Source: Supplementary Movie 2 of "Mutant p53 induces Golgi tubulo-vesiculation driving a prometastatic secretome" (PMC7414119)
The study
The authors ask whether mutant p53 and miR-30d affect the organelles and transport steps that cells use to secrete proteins, using cultured human cell lines, mice and patient samples.

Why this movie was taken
It is a live-imaging transport assay in MCF10A cells (human, normal-like breast epithelium). Green is MannII-SBP-EGFP, a fluorescent reporter made from the Golgi enzyme alpha-mannosidase II. In the RUSH system, a second protein (Streptavidin-KDEL, not visible) acts as a hook that holds the reporter in the endoplasmic reticulum (ER); adding biotin (40 µM, time 0) releases it in all cells at once. Left panel, CTRL: cells transfected with the control. Right panel, miR-30d: cells transfected with a miR-30d mimic, which raises miR-30d activity. Total time is 2 hours; the frame interval is not stated and no clock is printed. Scale bar 20 µm.

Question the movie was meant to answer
Where is the reporter in the cell over time after biotin is added, and does this differ between control and miR-30d cells?

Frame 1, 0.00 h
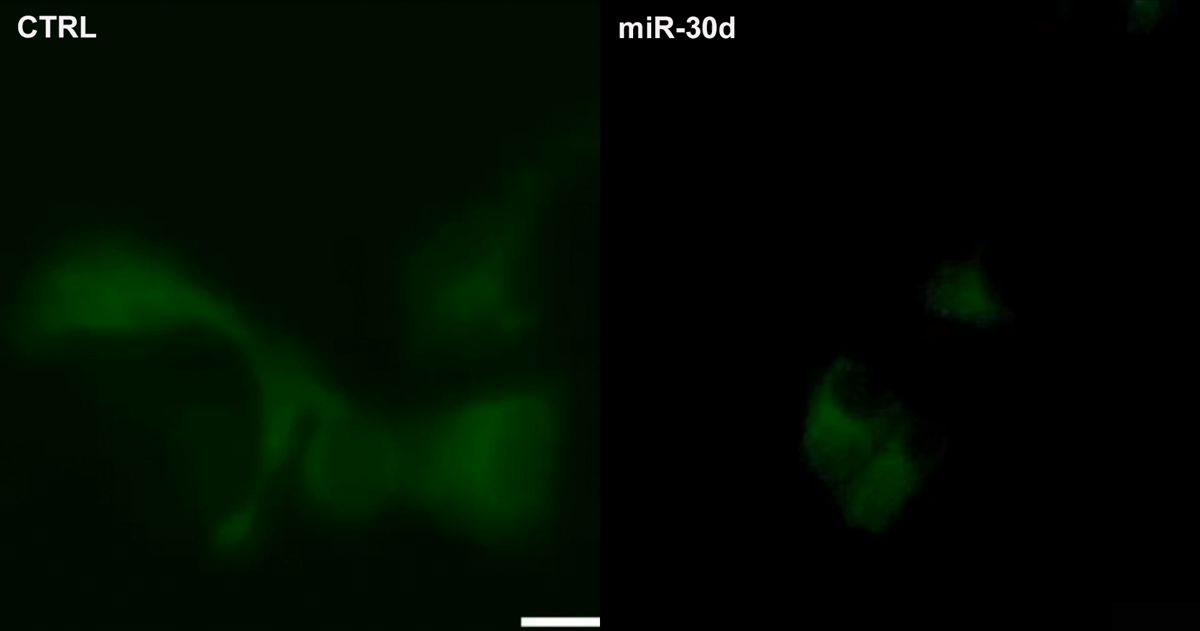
These breast epithelial cells are holding a Golgi enzyme at the start of the secretory pathway, with MannII-SBP-EGFP spread diffusely through the cell bodies in both panels and no compact bright body beside any nucleus. That fits retention in the ER, where the SBP tag binds Streptavidin-KDEL, although the ER network itself is not resolved. In a control cell the reporter also extends into long, thin processes, as expected of an ER that reaches the cell periphery; in one miR-30d cell it borders a dark, rounded region, possibly the nucleus.

Biotin outcompetes SBP for streptavidin and so frees the reporter as one synchronous wave. From other work, such cargo is collected at ER exit sites into COPII carriers, moves along microtubules through the ER–Golgi intermediate compartment, and joins the Golgi, where mannosidase II normally trims N-glycans and remains resident. Arrival should therefore appear as diffuse signal draining into a juxtanuclear structure. How quickly it gathers tests ER export and ER-to-Golgi transport; the shape it takes reports Golgi organisation, and miR-30d could alter either. The miR-30d cells look smaller and dimmer, but control cells are blurred, so I would not yet read this as a difference in reporter amount or cell size.

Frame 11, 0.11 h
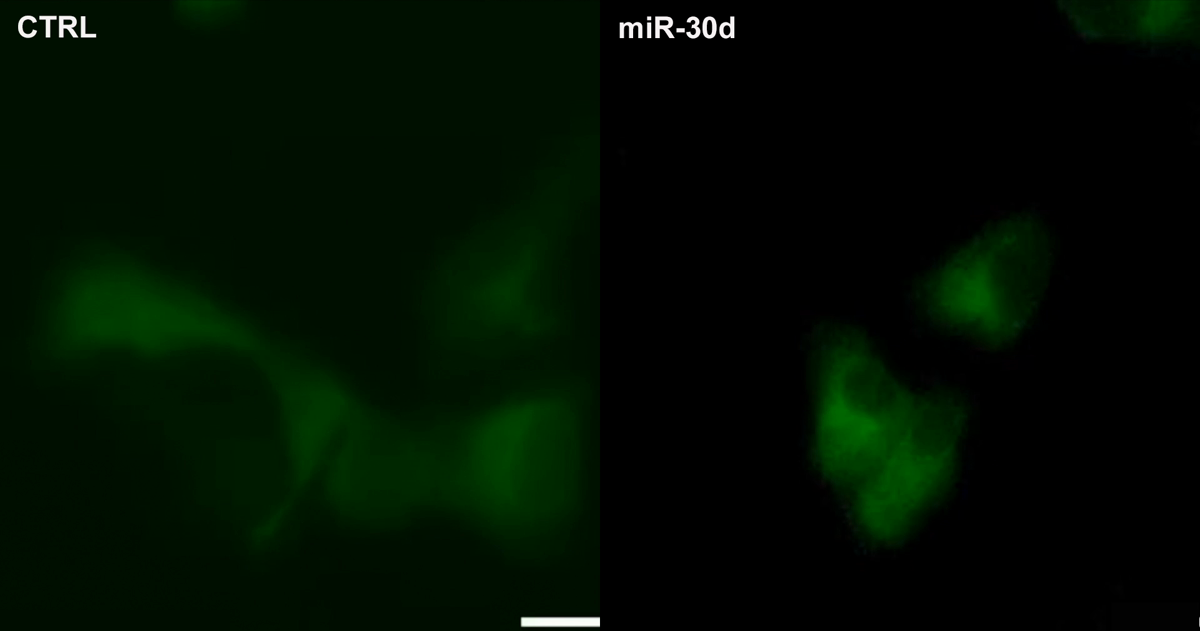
About seven minutes after biotin, most of the reporter still appears to be in the ER in both conditions. Control cells keep MannII-SBP-EGFP spread through the cell bodies and the thin process, with no compact Golgi body, although blur could hide small carriers or exit sites.

The miR-30d cells now show the reporter throughout the cytoplasm and largely excluded from rounded nuclei, which supports the earlier guess about the dark region. One cell is brightest in a broad zone against its nucleus, and the upper cell has a similar bias. This could be early cargo converging on the Golgi region, but it could equally be thick, ER-rich cytoplasm, since the same side was already brighter at the start.

The miR-30d cells brighten as a whole, probably from focus or exposure, because transport only redistributes reporter. Their dim margins are now visible, so their small size at time 0 was at least partly an underestimate. No difference in export rate can be read yet.

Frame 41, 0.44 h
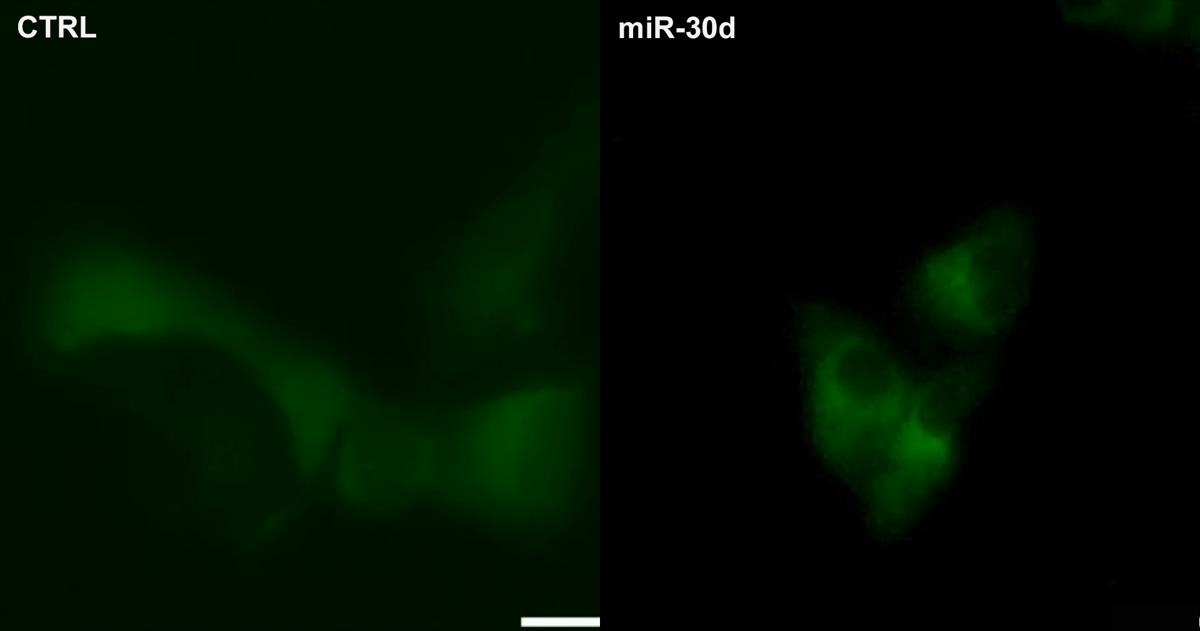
One miR-30d cell now appears to be moving MannII-SBP-EGFP out of the ER into a pre-Golgi or Golgi region. In the lower right cell of the touching pair, the reporter first brightens along one side of the nucleus at about 0.22 h, then builds into a broader juxtanuclear patch by 0.33–0.44 h, while the far end of the same cell dims. That opposite change favours redistribution over a focus shift and fits released cargo collecting near the microtubule-organizing centre, though cell movement could contribute.

Its neighbour does the reverse: its broad bright zone evens out around the nucleus, so thick ER-rich cytoplasm is now the better reading of that earlier zone. The upper cell keeps its juxtanuclear bias with little change.

Control cells still show diffuse reporter with no compact Golgi. In a HeLa screen, 30 minutes of biotin was used to bring this enzyme to the Golgi [PMC6797785], so at about 26 minutes these cells are not clearly late, and blur could hide early arrival; miR-30d cannot yet be called faster.

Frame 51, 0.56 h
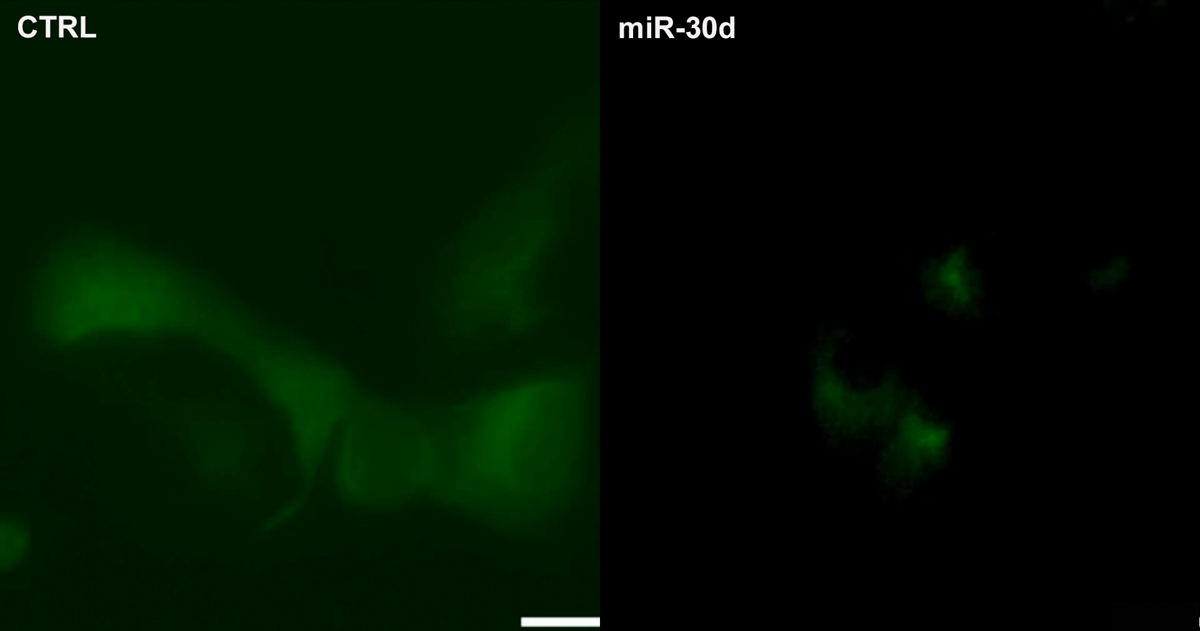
In the miR-30d cells, MannII-SBP-EGFP may be concentrating further at the Golgi region, but this interval cannot prove it. The upper cell now keeps signal mainly in a small, irregular patch beside where its nucleus lay, and the lower right cell keeps its juxtanuclear patch while its far end fades. Their left neighbour retains only a weak crescent around its nucleus, as expected if much of its reporter is still in the ER.

ER draining into the Golgi would leave such patches, but the patches should then brighten. Instead they dim along with every established cell in the panel, so lower exposure or focus drift probably hides the weak ER signal. The upper cell's patch was also already its brightest zone at 0.44 h.

The bright control cells still hold the reporter diffusely out into the thin process, with slightly clearer edges but no compact Golgi. Below the left control cell, however, a much dimmer cell now shows a small patch in its faint haze, which could be reporter starting to gather at its Golgi or the cell coming into focus. The controls may therefore not all be late, and a miR-30d effect on rate remains unproven.

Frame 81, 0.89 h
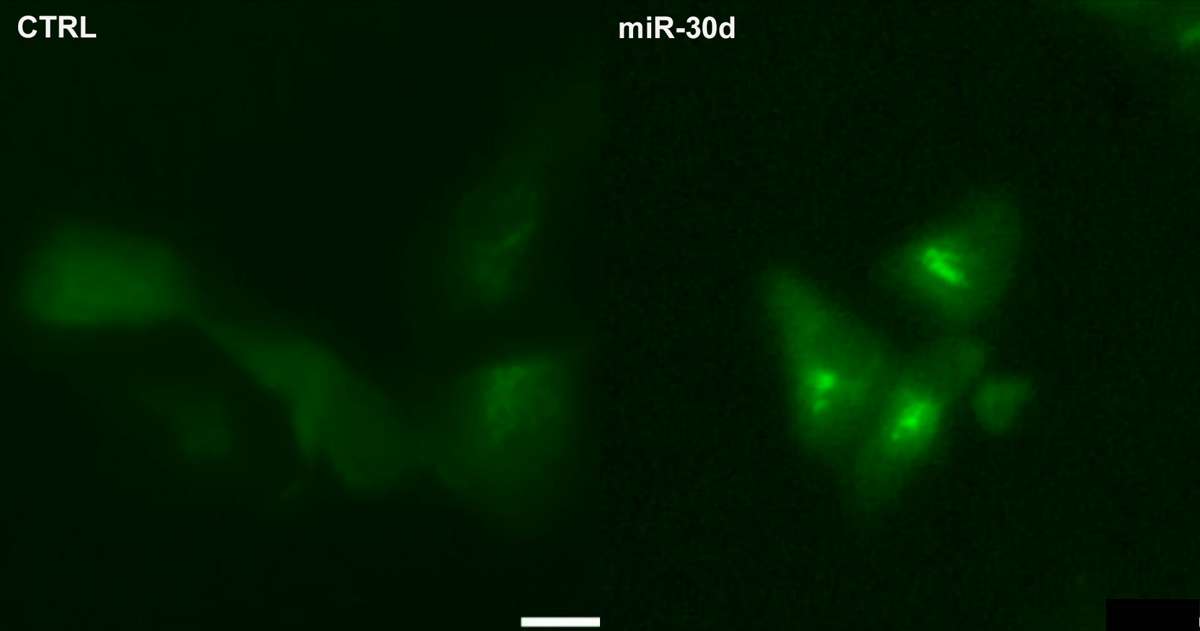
MannII-SBP-EGFP is now reaching the Golgi in both conditions, though unevenly among control cells. The upper miR-30d cell resolves a short, lobed body by 0.67 h, which supports reading its earlier patch as Golgi. Its left-hand neighbour, still ER-like at 0.56 h, gathers reporter beside its nucleus and forms a compact, two-part body by 0.89 h. The lower right cell's broad patch condenses last. Panel brightness flickers, but these bodies gain contrast against their own cytoplasm, so reporter is probably moving in. The remaining haze suggests incomplete ER export, or out-of-focus light.

Two control cells develop fine juxtanuclear threads resembling a Golgi ribbon, the upper one faintly from 0.67 h and the lower right one from 0.78 h, while the dim lower cell's patch becomes mottled. The elongated cells stay diffuse. miR-30d therefore does not block ER-to-Golgi transport. At 0.89 h the three miR-30d Golgi bodies are about 4–5.5 times as bright as their own cytoplasm, against 2.5 or less in the bright control cells; at 0.33 h both groups were near 2–3. Reporter is thus concentrating earlier in the miR-30d cells of this field. Faster transport would explain that, but three cells, blurred controls and differences in cell thickness leave it unproven.

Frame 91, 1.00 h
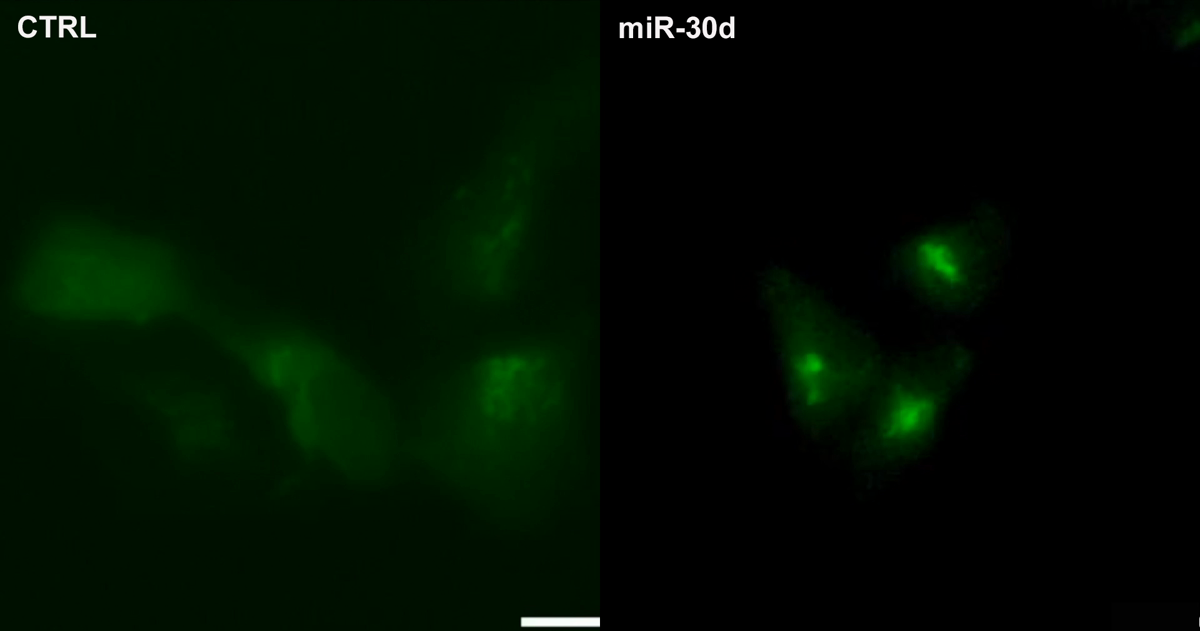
Control cells are catching up in delivering MannII-SBP-EGFP to the Golgi. The lower right control cell now packs reporter into a denser, granular network beside its nucleus. The upper one shows small puncta strung along its threads, which could be transport carriers, ERGIC clusters or Golgi elements newly in focus. The middle elongated cell, diffuse until now, gains a brighter patch and short strands at one end of its body, probably its first Golgi accumulation. The left control cell remains diffuse, so arrival differs from cell to cell by tens of minutes despite synchronous release, or focus conceals it.

The miR-30d cells keep their Golgi bodies in place as short, compact clusters, with the left cell's two parts now more elongated. Their cytoplasmic haze drops, but the background goes black, so this cannot be read as ER emptying. The small rounded body beside the lower right cell is also gone, although a dimmer arm of that cell can still be seen, so it was probably a passing fragment rather than a neighbour hidden by the darker image. The controls' looser, more extended Golgi makes a shape difference more plausible, though depth and focus still confound it.

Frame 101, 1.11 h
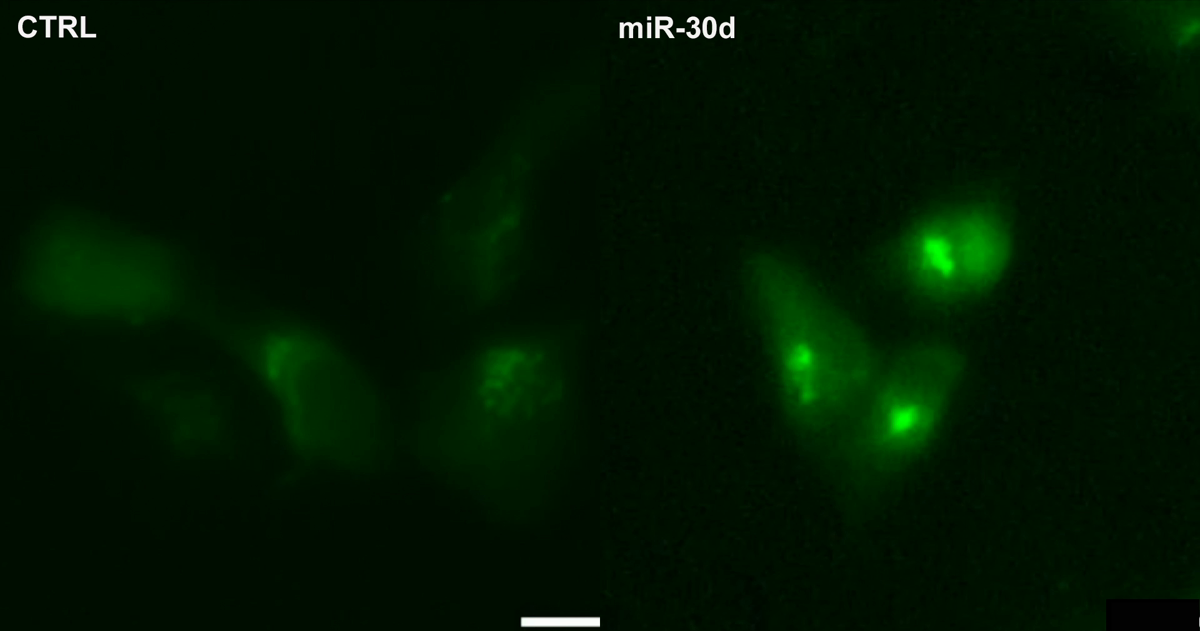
Control cells are still loading MannII-SBP-EGFP into the Golgi. The middle cell now shows a curved strand hugging one side of a large rounded area, probably its nucleus, which supports reading its earlier patch as Golgi arrival. The lower right cell's Golgi resolves into separate granules and short loops, and the upper cell keeps its faint threads. The left cell remains diffuse, so its reporter is probably still in the ER.

In the miR-30d cells the Golgi bodies stay short and compact, and the lower right cell's broad patch tightens into one small, dense spot. Cytoplasmic haze returns along with the background, confirming that its loss at 1.00 h was not ER emptying: some reporter probably remains in the ER. The upper cell brightens most, with a rounded diffuse zone beside its Golgi. ER above or below the nucleus in a thickening, rounding cell could explain this, but a focus shift could too.

The contrast in Golgi shape persists, compact against extended, while a difference in delivery rate remains unproven.

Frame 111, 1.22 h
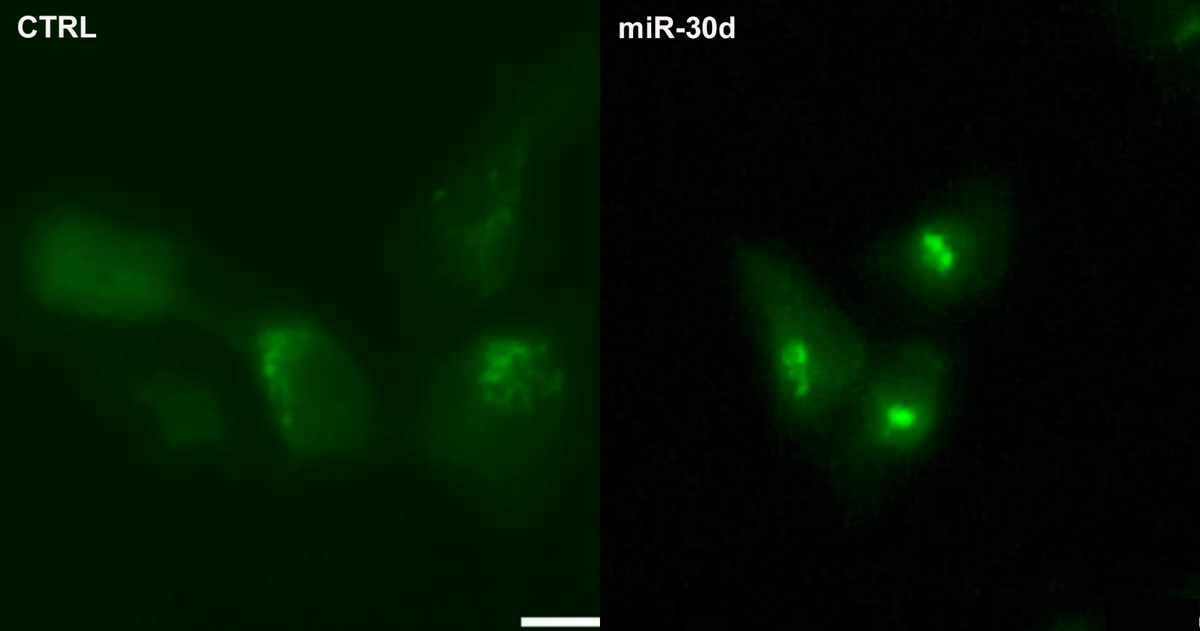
Control cells are still filling the Golgi with MannII-SBP-EGFP. In the middle cell, the curved strand becomes a row of bright granules along one side of the nucleus, confirming Golgi arrival. The lower right cell's network looks denser, and the upper cell shows more puncta along its threads. The background also rises, so brightness alone proves little, but granules standing out from their own cytoplasm suggest continued loading, sharper focus, or both. The left cell stays diffuse, probably still holding reporter in the ER.

The miR-30d cells keep short Golgi clusters, now resolved into lobes in the upper cell and a small loop-like body in the left one. The upper cell's diffuse rounded zone disappears in one step without an obviously larger Golgi, so focus or a brief shape change explains it better than ER emptying, and lasting rounding now looks unlikely.

The compact-versus-extended difference is now clearer, but it should not be read as the effect of miR-30d on Golgi structure. In the same study's GM130 z-stack, which stains the Golgi directly, the pattern is the reverse: mostly compact in control cells, and spread into tubules and fragments with miR-30d. Bright, blurred reporter that hides fine structure, or which few cells were filmed, is the likelier source.

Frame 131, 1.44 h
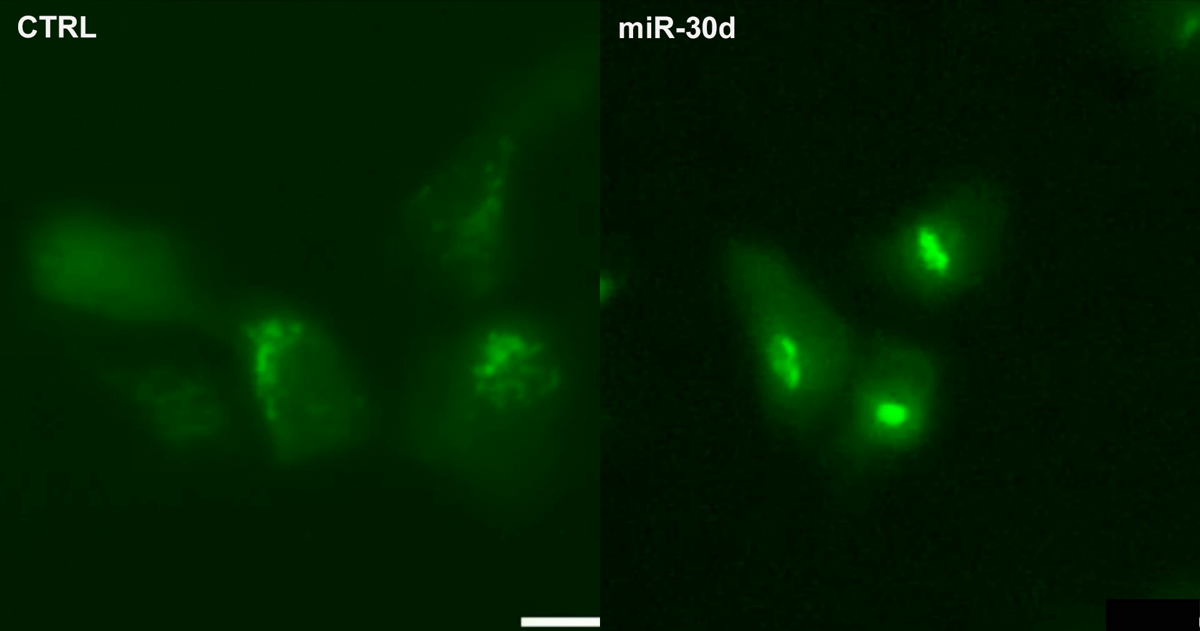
Control cells keep loading MannII-SBP-EGFP into Golgi bodies already formed, and the reporter stays there, as expected of a resident enzyme that is kept in the Golgi rather than sent on to the cell surface. In the middle control cell, the granules along the nucleus look more continuous, forming a thicker strand that broadens at one end. Its Golgi and that of the lower right cell have gained modestly on their own cytoplasm, from about 4 to 4.5–5 times as bright, so this is not only a brighter panel. The lower right cell keeps its granular network, and the upper one its puncta and threads. The left cell is still diffuse, so its reporter remains probably in the ER unless focus hides a Golgi.

In the miR-30d cells, the upper cell's separate lobes look joined into a short rod by 1.33 h and stay that way, while the left cell's loop narrows. Golgi elements may be rearranging or turning relative to the focal plane. The lower right cell's dense spot looks larger only as the whole panel, background included, brightens. Little further concentration shows here, so these cells seem nearer a plateau than the controls, which fits their earlier start, though the brightest Golgi signal is close to the display limit.

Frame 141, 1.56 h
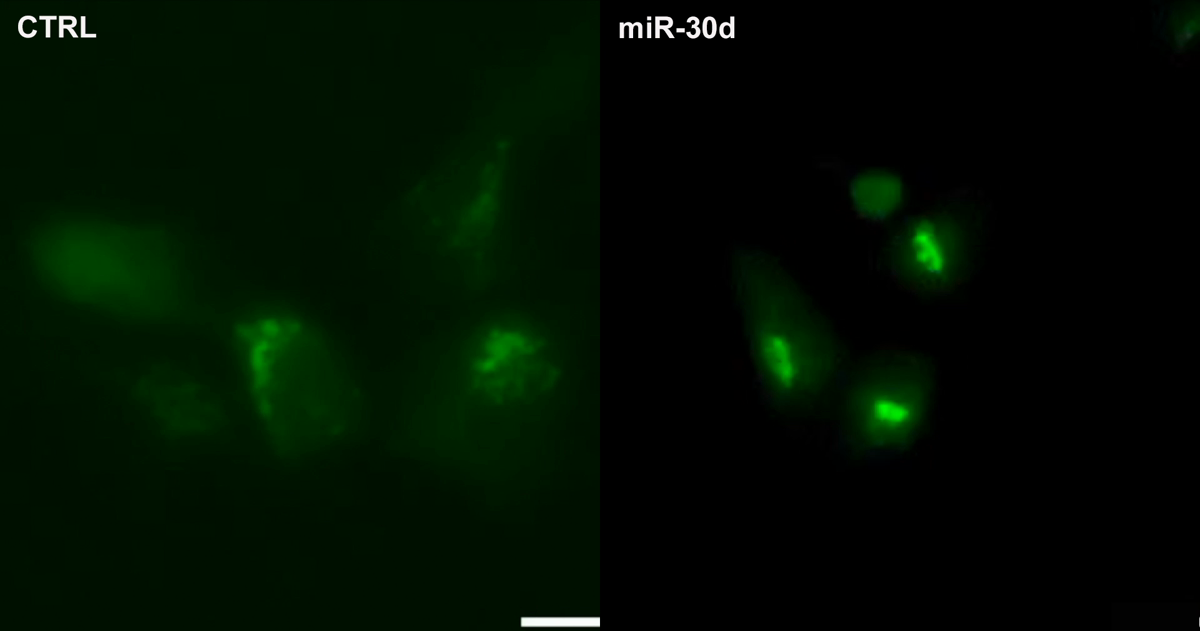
MannII-SBP-EGFP stays in the Golgi bodies it has already reached, and control Golgi gain nothing measurable on their cytoplasm over this short step. In the miR-30d cells, the lower right cell's dense spot now resolves into a short, two-lobed bar, the left cell's loop closes into one elongated body, and the upper cell's rod shows lobes again. Golgi elements may be rearranging or tilting, but the background also goes black, so sharper focus or contrast could explain this, and the lost haze is not evidence of ER emptying. Control Golgi remain extended and granular, with the upper cell's puncta less distinct, and the left cell is still diffuse. In the middle control cell, a few faint puncta are now clearer on the far side of the nucleus from its main Golgi; these could be scattered Golgi elements or carriers.

A round, evenly fluorescent body without a Golgi, about 13 µm across, appears abruptly beside the upper miR-30d cell. It is probably a detached cell or large fragment drifting in, since nothing grew there beforehand. The transient rounded zone at 1.11 h may likewise have been a passing body, rather than that cell's own ER.

